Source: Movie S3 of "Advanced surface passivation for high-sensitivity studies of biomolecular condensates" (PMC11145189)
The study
The authors coat hydrophobic glass with the surfactant Pluronic F127 to reduce sticking of condensates and proteins, hold condensates in place with sparse biotin-NeutrAvidin anchors, and use these surfaces for sensitive fluorescence imaging.

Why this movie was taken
It is the single-molecule tracking experiment. There are no cells: condensates are formed in a test buffer from two purified engineered proteins, polySUMO and polySIM (5 µM). About 0.1% of the polySIM carries the dye Atto 647N, so bright spots are individual labelled polySIM molecules; the lines are computed trajectories (TrackMate) drawn over the background-subtracted image. The blue and cyan colours are display colours whose meaning is not stated. Imaging was by inclined-sheet (HILO) illumination, single panel, at 50 Hz (20 ms per frame). The first 100 frames of tracking movies were discarded so that only newly entered molecules are followed. The caption gives playback as ten times actual speed. No clock or scale bar is visible in the frames supplied.

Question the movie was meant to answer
Where do newly entered polySIM molecules go within the condensates, and how do they move there?

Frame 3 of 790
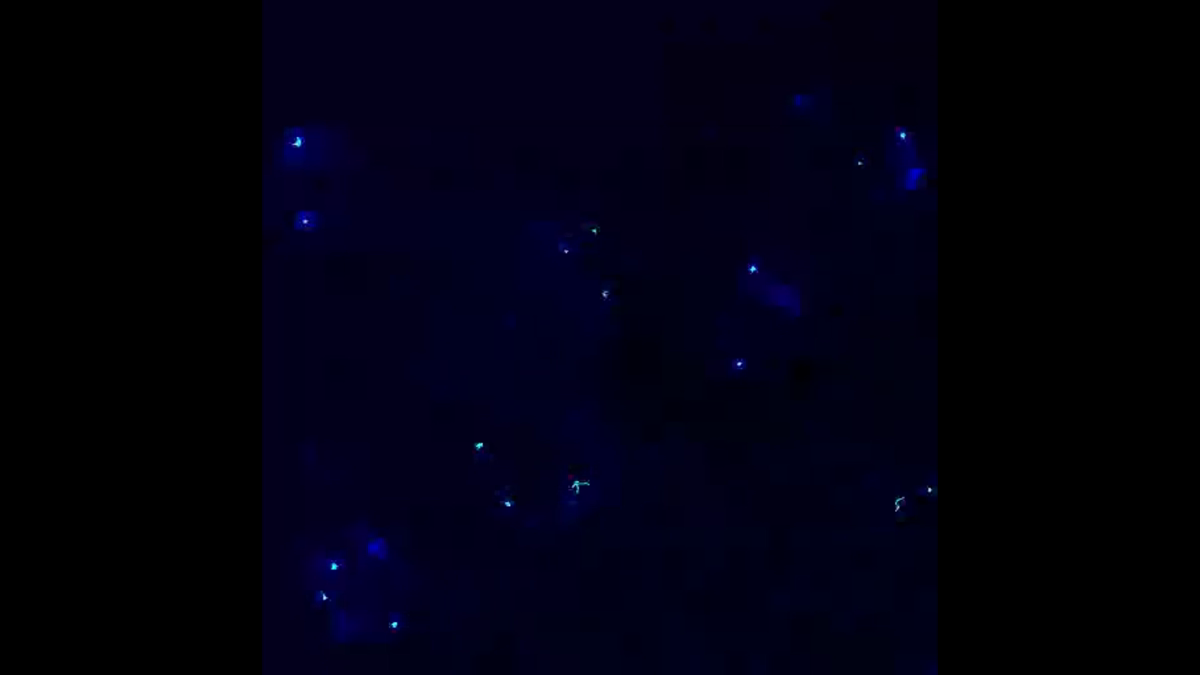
The system is a protein-only condensate, built from two engineered chains: polySUMO, a string of SUMO domains, and polySIM, a string of the short motifs that dock into a groove on SUMO. Each SUMO–SIM contact is weak and short-lived, but with many per chain the proteins crosslink into a dense, still rearranging network that separates from the dilute buffer. A polySIM molecule should therefore move through it by releasing and rebinding contacts, held by many at once but rarely by all for long. With only about one polySIM in a thousand carrying Atto 647N, single chains can be followed against an unlabelled network, which tests whether newcomers roam the condensate or are confined to parts of it.

At this moment, a sparse set of labelled polySIM molecules is spread over the field, some in loose groups that may share a condensate, though the unlabelled condensate boundaries cannot be seen. Most trajectories are tight knots, as expected for chains held locally by the network or only just detected. Two, one low in the centre and one near the right edge, stretch into short branched or curved paths, so those molecules have probably moved more freely. Diffuse glows without tracks may be out-of-focus or fast-moving polySIM.

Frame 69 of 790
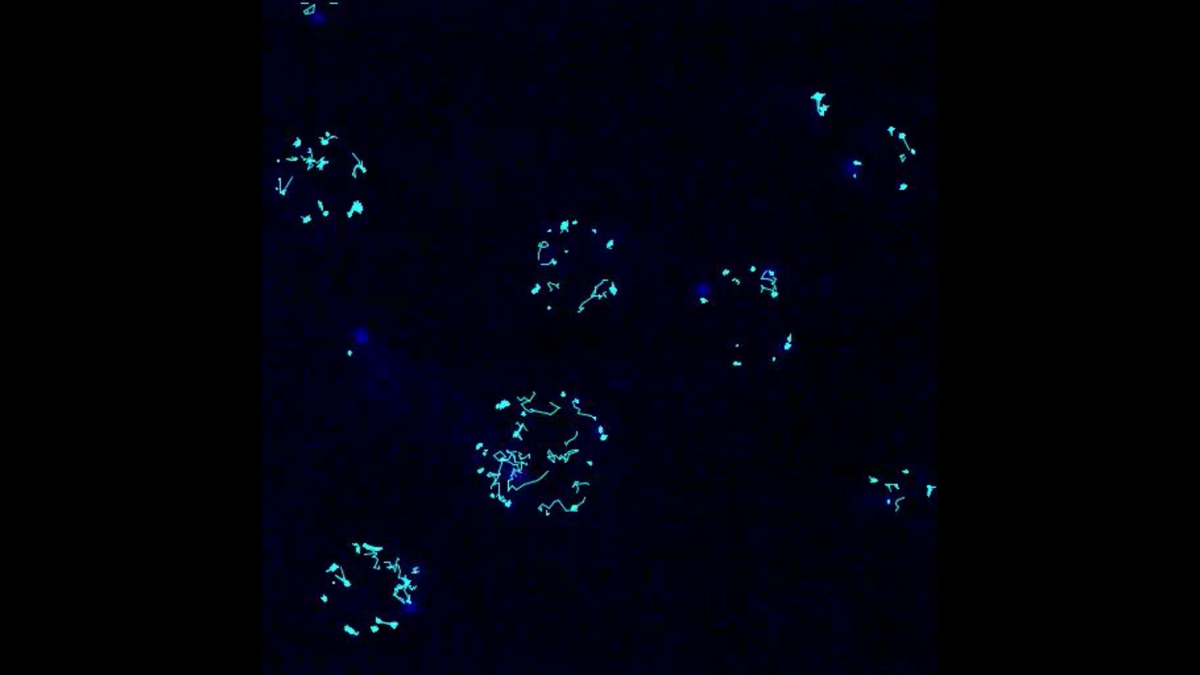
Labelled polySIM is being held mainly at condensate edges: as tracks accumulate, short knots build up around several rounded areas, outlining condensates that could not be seen before. Because old tracks stay drawn after the molecule has gone, these rings record past visits, not how many molecules are present now. A newcomer from the buffer meets the surface first, and the many knots there suggest that it soon docks on free SUMO sites and is held locally, perhaps until it bleaches or leaves. The number of labelled chains visible at once falls from about 20 to about 7 early in this stretch, so some of the first ones were probably unbleached residents rather than newcomers.

Not all are held. In the largest condensate, one path begins inside, wanders, then reaches the lower-left rim; later tracks cross the interior too, so the interior is accessible and motion is mixed. Free sites may be richer at the edge, but fast interior molecules that escape tracking would exaggerate the rings. Few tracks lie between condensates, consistent with low sticking to the passivated glass.

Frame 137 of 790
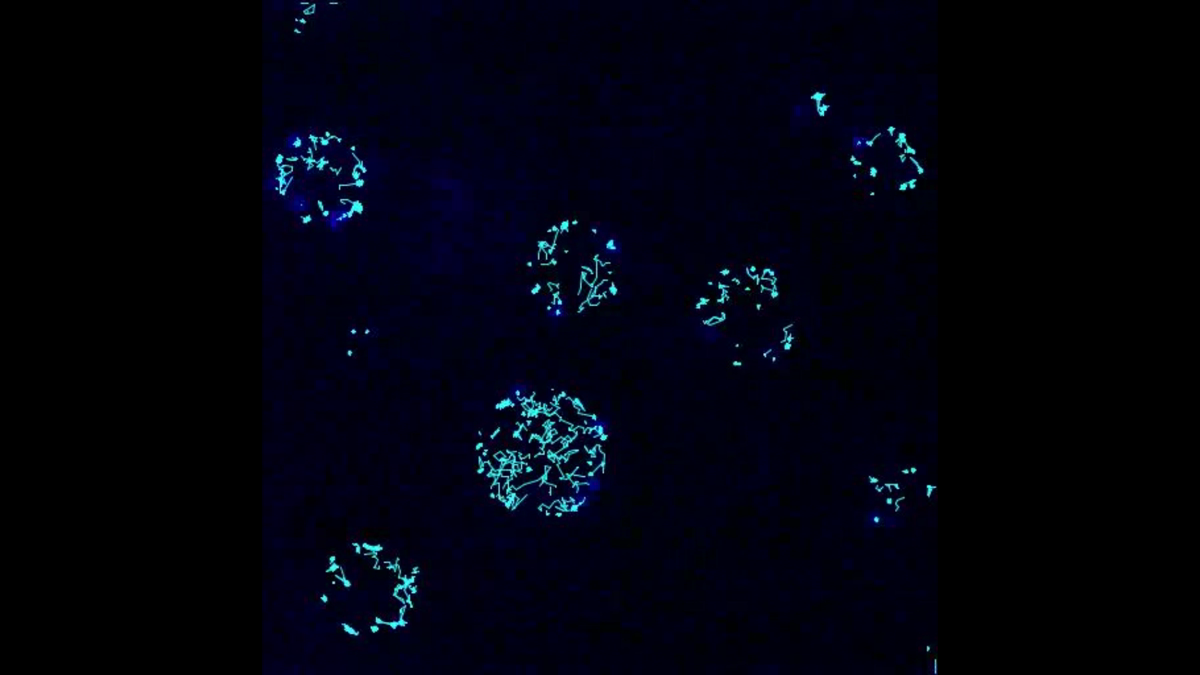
The condensates now differ in where polySIM can be followed. In the largest, labelled chains travel through the interior, leaving long, branched tracks that fill much of the centre, so the earlier picture of capture mainly at edges no longer fits all molecules there. The upper-central condensate also gains long interior tracks toward its right side. Such paths suggest chains that release some SUMO contacts and rebind others as they go. Compact knots are still added chiefly along the rims: in the lower-left condensate the centre stays almost empty while the rim gains a few tracks, and the upper-right one mostly completes its ring. Holding and roaming therefore seem to favour different places.

One explanation is that free SUMO sites are unevenly distributed, so polySIM is held where they are plentiful and moves on where they are scarce. Geometry could contribute: the thin light sheet may cut the largest condensate near a curved surface, so that surface motion looks like interior motion.

Between these condensates, brief detections appear only at one isolated site, which could be a very small condensate or a few chains stuck to the glass.

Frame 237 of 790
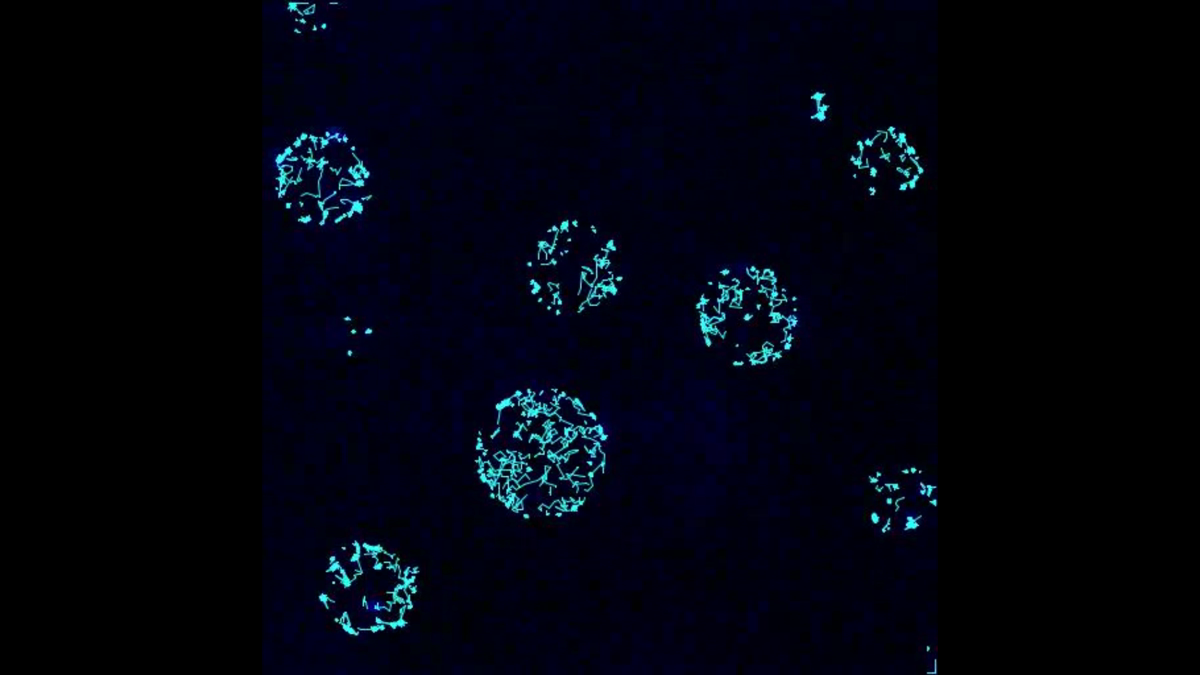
PolySIM is moving along condensate edges as well as being held there. At the left edge of the right-central condensate, a molecule appears in a short knot; its signal then stretches along the rim as a narrow track lengthens there, and a new compact knot forms a little farther up. A chain that swaps SUMO contacts one at a time could creep this way without letting go, although separate arrivals linked into one track could look similar. Soon afterwards a wandering path spreads just inside the upper-left part of this condensate. It gains more than any other, mostly as roaming tracks in a broad band inside its edge, while its centre gains only a few detections.

The earlier contrast between condensates now looks partly like chance sampling of few molecules. The largest one gains mostly rim tracks, its interior web barely growing, whereas the upper-left one acquires a long path across its middle, and the upper-right and lower-left ones gain interior tracks. Interiors therefore seem open to polySIM, with edges favoured for trackable dwelling. Binding-site differences remain possible, but fast interior molecules may still be missed.

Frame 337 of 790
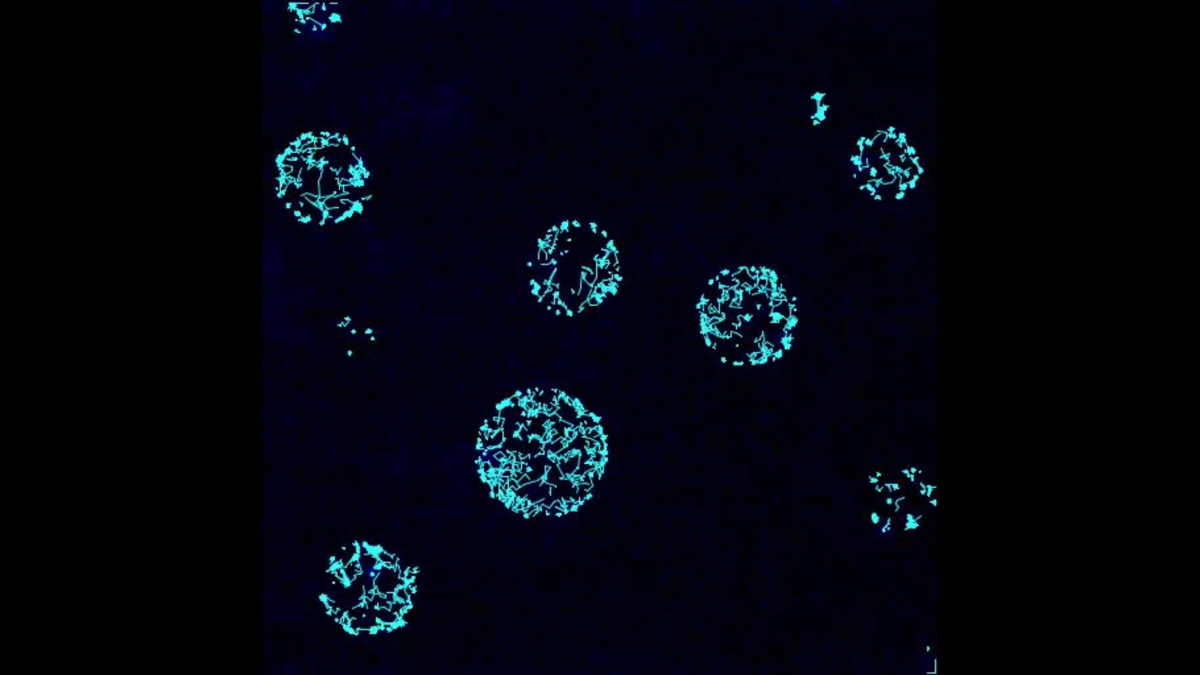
PolySIM keeps being held mainly at condensate surfaces. Short knots fill gaps along the upper-central condensate's right and lower edges while its middle stays almost empty, and they thicken the upper and right rim of the upper-left condensate and the right edge of the largest. In the upper-right condensate, diffuse polySIM signal at the lower edge is followed by tracks closing that part of the ring, possibly a mobile molecule becoming held. Edges are not only places of holding, though: in the largest condensate longer paths also run just inside the left and lower rim.

Interior entry continues alongside this: a branched path crosses the lower-left condensate's formerly empty centre, and a labelled molecule is later seen inside it. Its longer steps suggest looser holding than in the rim knots, probably because fewer SUMO contacts grip the chain at once.

New tracks fall on the same outlines, so the anchored condensates are not drifting appreciably, and these paths report molecular motion. The sparse detections left of centre now sit in a small loose ring, so they more probably mark a small condensate than polySIM stuck to glass.

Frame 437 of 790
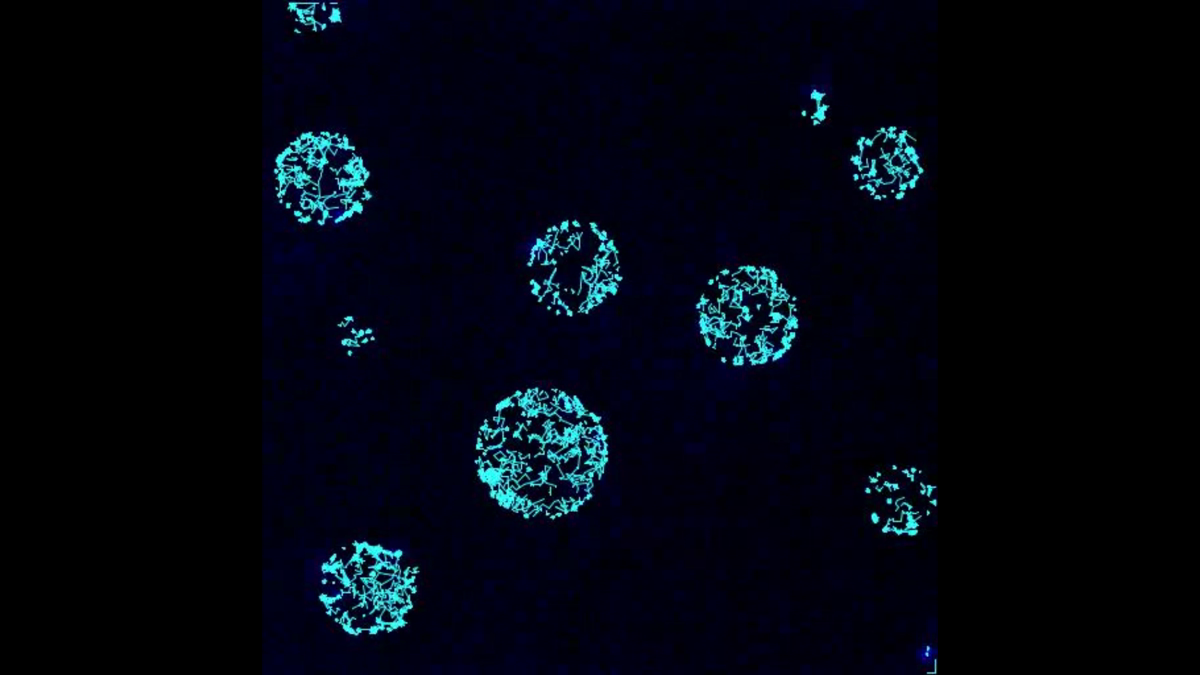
Labelled polySIM now shows its range of behaviour side by side. In the lower-left condensate, a dense web spreads over the middle and right half of the interior in two bursts, one at the start of this stretch and one about halfway through it. That timing suggests a few chains exploring the network by swapping SUMO contacts, rather than many separate arrivals. In the largest condensate, a dense patch fills in just inside the lower-left rim over a similarly short time. It is about a sixth of the condensate's width, two to three times as wide as the knots left by held molecules, and the study's companion movie sorts these tracks as mobile. A chain was therefore probably roaming within a confined pocket, rebinding nearby sites again and again, rather than standing still, or several chains moved there in turn.

The upper-left condensate fills in across its interior too. The upper-central condensate gains short tracks near its top and left edge, yet its middle remains largely untracked. This revives the possibility that available binding sites are patchy, though sparse labelling and missed fast molecules could still explain the gap.

New tracks also appear inside the small ring left of centre, strengthening the view that it is a small condensate.

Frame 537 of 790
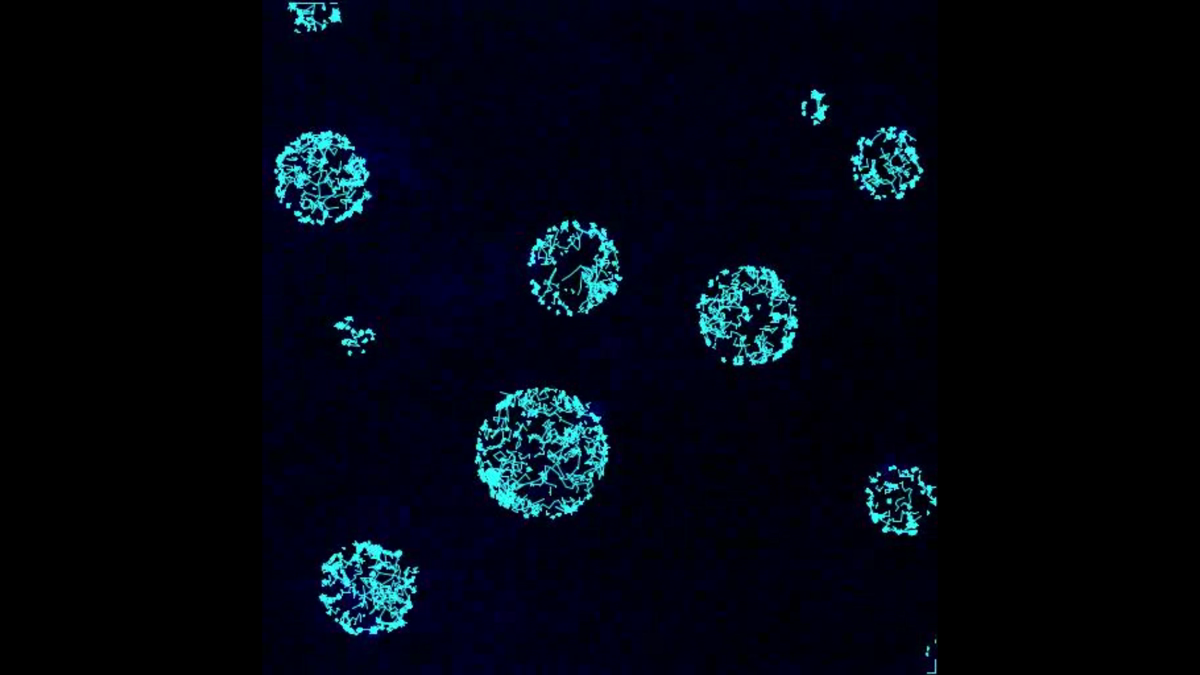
Labelled polySIM now enters the part of the upper-central condensate that had stayed almost untracked. Late in the interval, a path reaches from its dense right side into the empty middle in unusually long, straight steps, covering more than half the condensate's radius, so this region is accessible to the chain. A molecule briefly released from most of its SUMO contacts could move this way, consistent with quick passage leaving few tracks there, although TrackMate linking two different molecules could draw the same line. One path cannot rule out patchy binding sites.

Elsewhere, holding and roaming continue together. In the right-edge condensate, labelled polySIM signal appears at the left rim and short tracks thicken that side, while branched paths spread through the interior. The upper-left and right-central condensates also gain interior tracks. The small condensate left of centre gains a compact knot on its upper left, where polySIM signal appears twice, suggesting repeated arrivals or one molecule blinking.

A short track also juts beyond the largest condensate's upper-left rim, possibly a chain caught while arriving or leaving. The buffer is otherwise almost trackless.

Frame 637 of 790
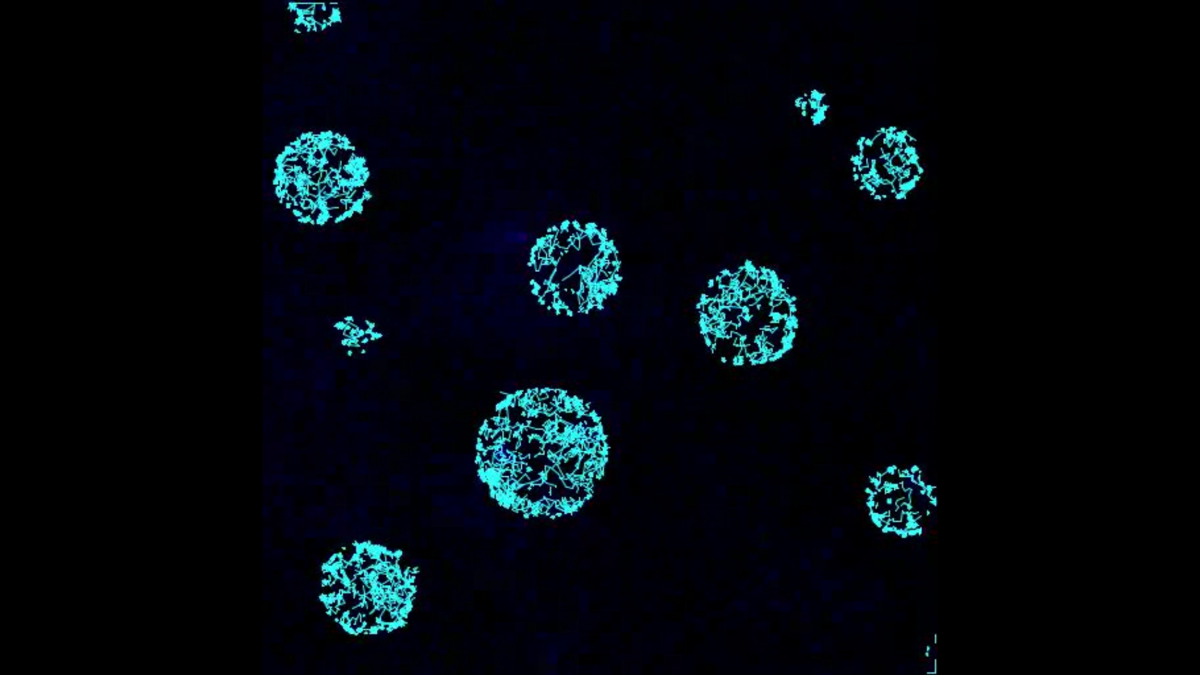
Labelled polySIM keeps entering both edges and interiors, and the contrast between condensates narrows further. In the right-central condensate, a path first crosses the upper interior. A compact knot then builds at its top, slightly beyond the earlier outline, probably from chains docking on outer SUMO sites, although a tiny attached droplet could look similar. Only afterwards does polySIM signal appear at its upper-left rim, followed by more tracks inside. In the upper-left condensate, signal persists near the lower-left edge and a second one appears at the bottom, as tracks thicken there and within, consistent with local holding plus roaming.

The small condensate left of centre gains its new tracks in one early burst, then stays unchanged, as expected when rare labelled chains arrive singly. The small upper-right cluster extends leftward, so it too may be a tiny condensate. The upper-central condensate gains tracks in its left and lower interior, but much of its centre stays open, so the earlier long crossing remains exceptional there.

A faint smear just outside that condensate leaves no track, possibly polySIM diffusing too fast in buffer to follow.

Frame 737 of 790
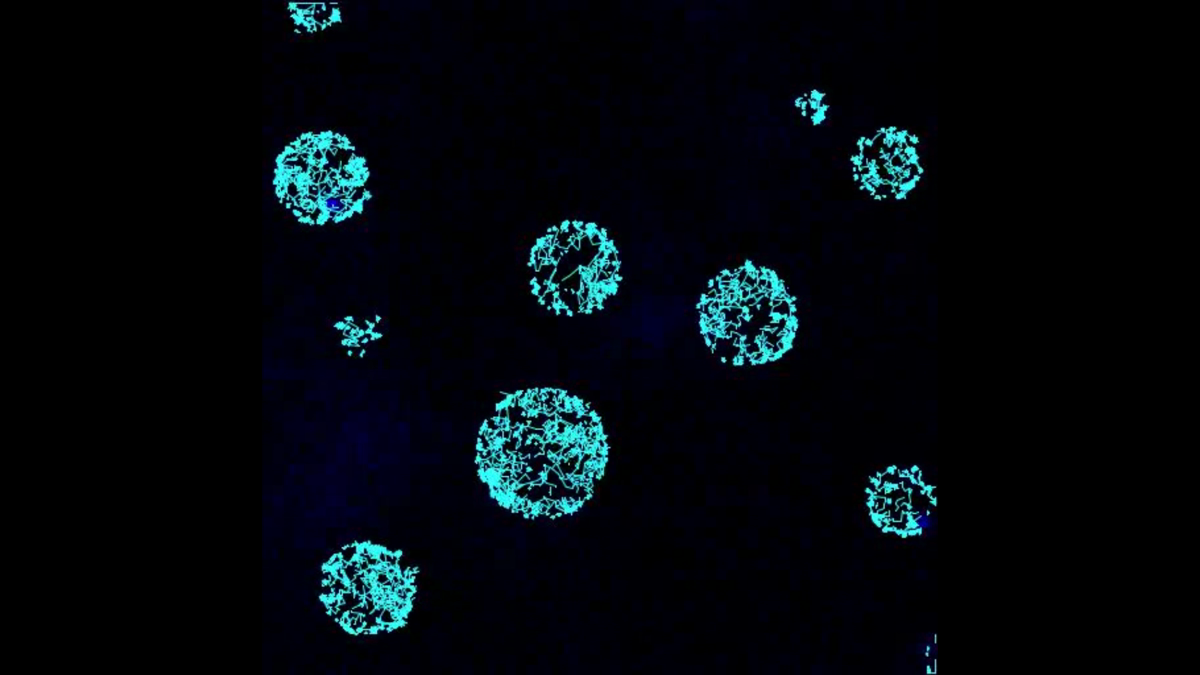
Labelled polySIM now reaches the condensates much less often. Only about two or three labelled chains are visible at a time, where seven to nine were usual before, and new tracks build up at roughly a third of the previous rate. Bleaching of the labelled pool probably explains most of this, although some new tracks may be hidden among old ones and a slight loss of focus could also dim the chains.

Those that arrive still use both edges and interiors. In the largest condensate new tracks lie mainly near the left rim, and the upper-left and lower-left ones gain a few short tracks inside. At the lower-right edge of the right-edge condensate a spot persists over the last part of the interval, so a chain is probably held there by several SUMO contacts. By contrast, a bright spot inside the lower part of the upper-left condensate is only a brief flash at the very end. The small condensate left of centre gains little more than a short knot at its upper right.

Faint glows come and go in the buffer beside the largest condensate without leaving tracks, which fits unbound polySIM diffusing too fast, or too far out of focus, to be followed. The outlines neither grow nor merge, and the upper-central condensate's middle remains sparse.

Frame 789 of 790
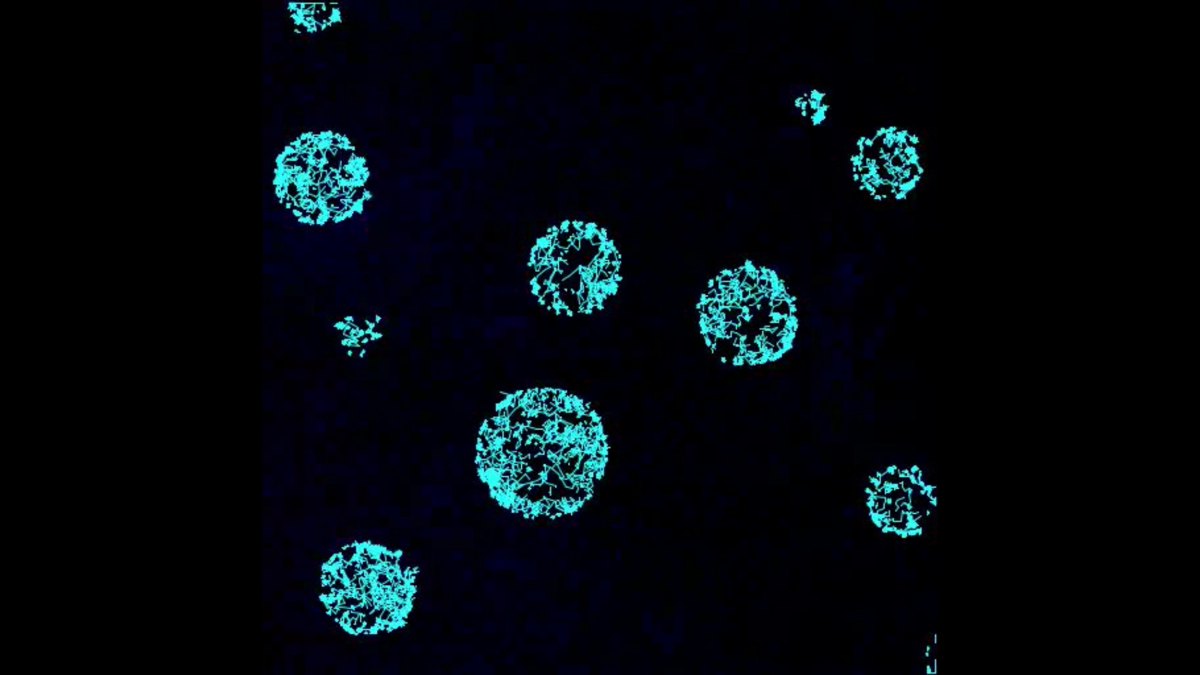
Single polySIM molecules keep visiting the condensates rarely and briefly, while the droplets stay the same size and in place. The molecules that were bright in the upper-left and right-edge condensates disappear almost at once. They may have left, moved out of focus, blinked or bleached. Neither of those condensates gains appreciable tracks afterwards.

The new tracks instead lie mainly inside two others. In the upper-central condensate, a signal at the left rim is soon followed by short paths reaching inward from that side, which would fit a chain entering through the surface, though two separate molecules could look the same. In the lower-left condensate, short paths add to the interior in several separate visits, so polySIM goes on roaming there. Later signals flicker near the top of the upper-central condensate, and a faint glow in the buffer leaves no track.

Overall, polySIM reaches both edges and interiors, mixing local holding with roaming. The study's companion movies of this field separate the two: immobile molecules line the rims, whereas mobile ones fill the interiors. A curved surface seen in projection can crowd tracks at the rim, but roaming tracks seen in the same way show no such strong ring, so the edge preference probably belongs to the held molecules.

